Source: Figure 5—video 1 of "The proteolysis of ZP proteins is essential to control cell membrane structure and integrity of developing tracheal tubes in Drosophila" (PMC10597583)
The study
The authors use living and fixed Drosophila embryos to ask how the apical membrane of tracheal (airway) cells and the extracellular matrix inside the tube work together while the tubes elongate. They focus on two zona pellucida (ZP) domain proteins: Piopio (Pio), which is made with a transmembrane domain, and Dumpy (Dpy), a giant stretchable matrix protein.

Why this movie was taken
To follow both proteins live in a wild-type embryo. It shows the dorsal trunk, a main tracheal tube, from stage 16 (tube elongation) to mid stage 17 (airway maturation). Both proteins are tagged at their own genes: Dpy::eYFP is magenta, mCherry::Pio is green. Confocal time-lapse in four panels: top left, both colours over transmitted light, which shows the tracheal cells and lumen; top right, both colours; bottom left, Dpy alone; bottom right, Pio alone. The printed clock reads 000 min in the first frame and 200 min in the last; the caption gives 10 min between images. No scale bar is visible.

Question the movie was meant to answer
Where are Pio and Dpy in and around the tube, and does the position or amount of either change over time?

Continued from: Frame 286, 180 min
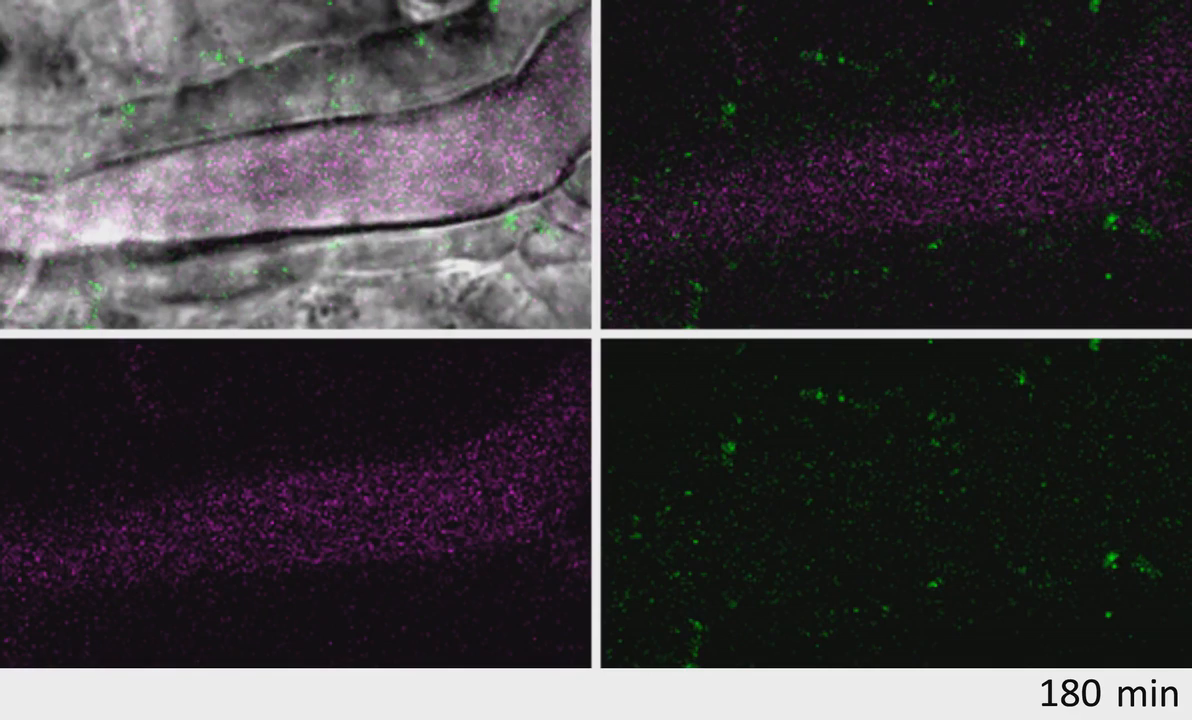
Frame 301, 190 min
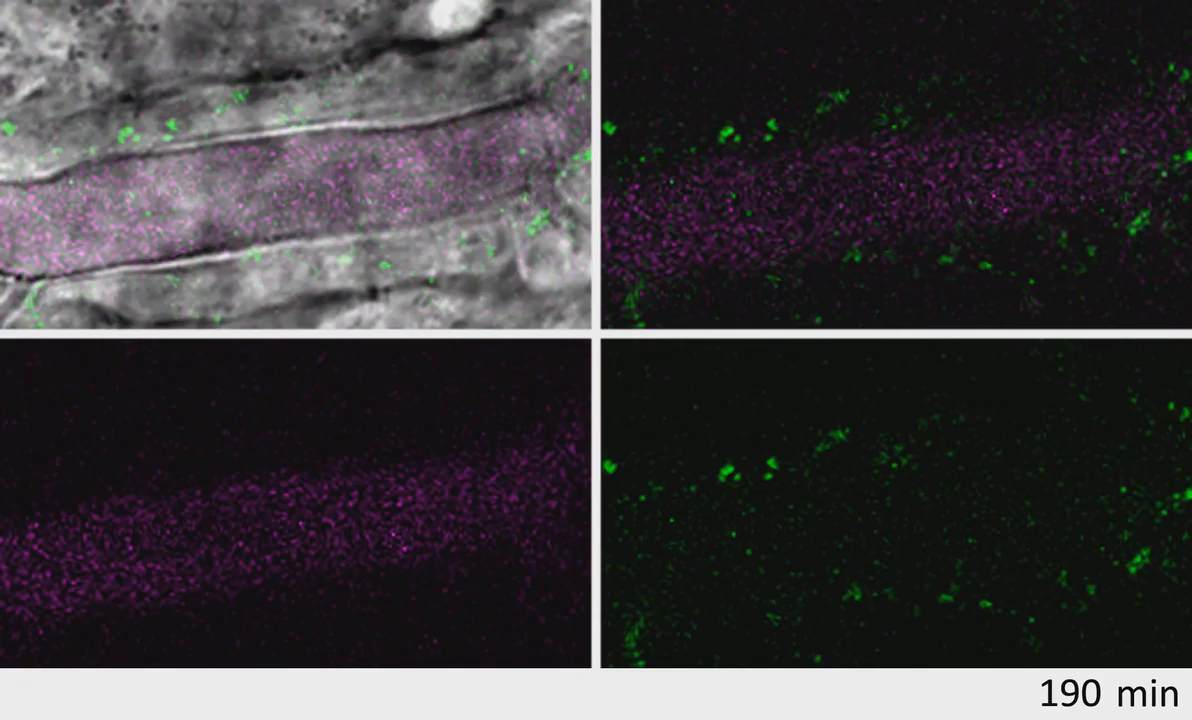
The trunk lumen still holds dispersed Dpy from wall to wall, and overall loss has slowed or is at least uneven. The end that looked most depleted at 180 min has partly refilled, while the middle and the far end are slightly dimmer. Mixing of soluble fragments along the tube could even out the signal, but the lumen edges have changed contrast, so a new section is likelier. The local depletion I reported at 180 min was therefore probably not clearance starting at that end. The outlying strand I used to argue against bleaching has also gone, which leaves that argument weak. Still, no core or distinct apical layer has re-formed.

Pio is brighter in compact clusters in the cell layer just outside one apical surface, with smaller puncta beneath the other. These fit enlarged secretory or endocytic compartments, yet they contain no detectable Dpy, so shared uptake is not shown. Fine Pio signal in the lumen has fallen further; it is still above that in distant tissue but no longer above that in the adjoining cells. The lumen keeps its diameter and is still liquid-filled.

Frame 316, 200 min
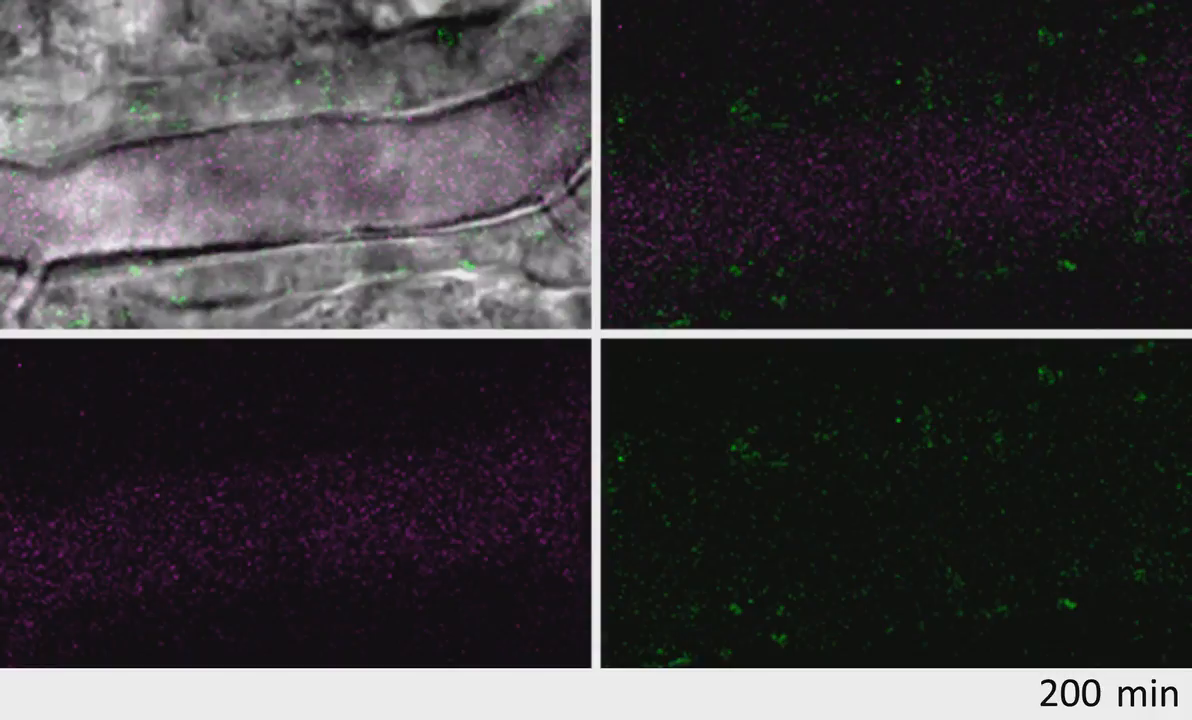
The tracheal lumen has lost more Dpy: the dispersed signal still spans it from wall to wall but is about a third dimmer than at 190 min, although both lumen edges are sharp and open side-branch mouths show at both ends. Down by about two thirds since 160 min, Dpy is probably being cleared, by degradation, uptake into tracheal cells or both. However, the Pio clusters have dimmed over the same ten minutes, so a shifted section or bleaching could account for part of this drop. No Dpy puncta mark uptake, and the lumen shows no gas.

The bright Pio clusters beside the apical surface have given way to small, loose groups in both cell layers, so the 190 min brightening was transient. Fine Pio signal in the lumen is down to slightly above that in distant tissue and below that in the adjoining cells, so released Pio has also declined.

Overall, Dpy changes from a cohesive core with apical layers to dispersed, declining material after about 140 min. Pio stays prominent in mobile puncta, but a fine luminal signal appears from about 110 min, before most Dpy disperses, and fades with it. This is good evidence of Pio release; whether release helps to free Dpy is not shown here.

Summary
Tracheal cells line the dorsal trunk and secrete an apical matrix into its liquid-filled lumen. From 0 to 130 min, Dpy stays organised as a cohesive central core, thin layers along both apical surfaces and extensions into side branches. A knot with a recurrent sideways strand persists; most of its changes probably reflect focus. Faint dispersed Dpy begins to gather around the core at 110–130 min. A clear haze fills much of the lumen at 140 min, the core is partly lost at 150 min, and core and apical layers are gone at 160 min. Luminal Dpy then falls, unevenly, by about two thirds by 200 min. Proteolysis followed by clearance is a plausible mechanism, but neither is directly visible.

Pio is brightest in changing puncta around the tube, probably including secretory or endocytic vesicles in tracheal cells. From about 110 min a fine Pio signal also fills the lumen. It is strongest around 150–160 min and then fades. The lumen shows no lasting change in diameter, and no gas appears.

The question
The movie answers this well for Dpy: a core and apical layers (0–130 min) become dispersed luminal material (140–160 min), which fades by 200 min. Bleaching alone is unlikely to explain the fading: in the companion movie of a Notopleural (Np) protease mutant, also sampled every 10 min, Dpy keeps its core and its overall signal falls by only about a fifth over 200 min, although imaging settings may differ.

For Pio the answer is less strong but positive. Puncta rearrange throughout, without a steady trend in amount. Fine luminal Pio is near background until about 100 min, exceeds both adjoining cells and distant tissue at 110–170 min, and declines to 200 min. Background specks rise at the same time, so the excess over tissue matters, not the raw count. This supports release into the lumen that begins before most Dpy disperses. No continuous apical line is resolved, and a faint Pio signal over the Dpy core could be leakage between channels.

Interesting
1. Dpy disperses within about 20–30 min after a long stable phase, and the lumen section holds about half again more signal at 150 than at 130 min. A protease switch could free Dpy, with matrix from outside the section or fresh secretion adding to it. In other work, Np is needed to degrade luminal Dpy (PMC6331135), and Dpy does not disperse in the companion Np movie. The dispersal is well supported, the increase less so. Volumetric imaging and FRAP before and after dispersal would test this.

2. Fine luminal Pio appears about 30 min before the Dpy haze becomes obvious. Np cleaves the Pio ZP domain in vitro (PMC6331135), and the companion Np movie shows no comparable luminal Pio. Shedding of Pio could therefore help to uncouple matrix from membrane, or the two proteins could be released separately by the same protease. The order is moderately certain; the causal link is a guess. A Pio that cannot be cleaved, imaged with tagged Dpy, would test it.

3. The Dpy strand returns at one knot and crosses the apical surface at 40, 60 and 130 min. It is probably matrix entering a narrow side branch: in the companion wild-type FRAP movie, a similar wedge marks where the core meets a branch. A tether is less likely but not excluded. Z-stacks with a branch marker would decide.

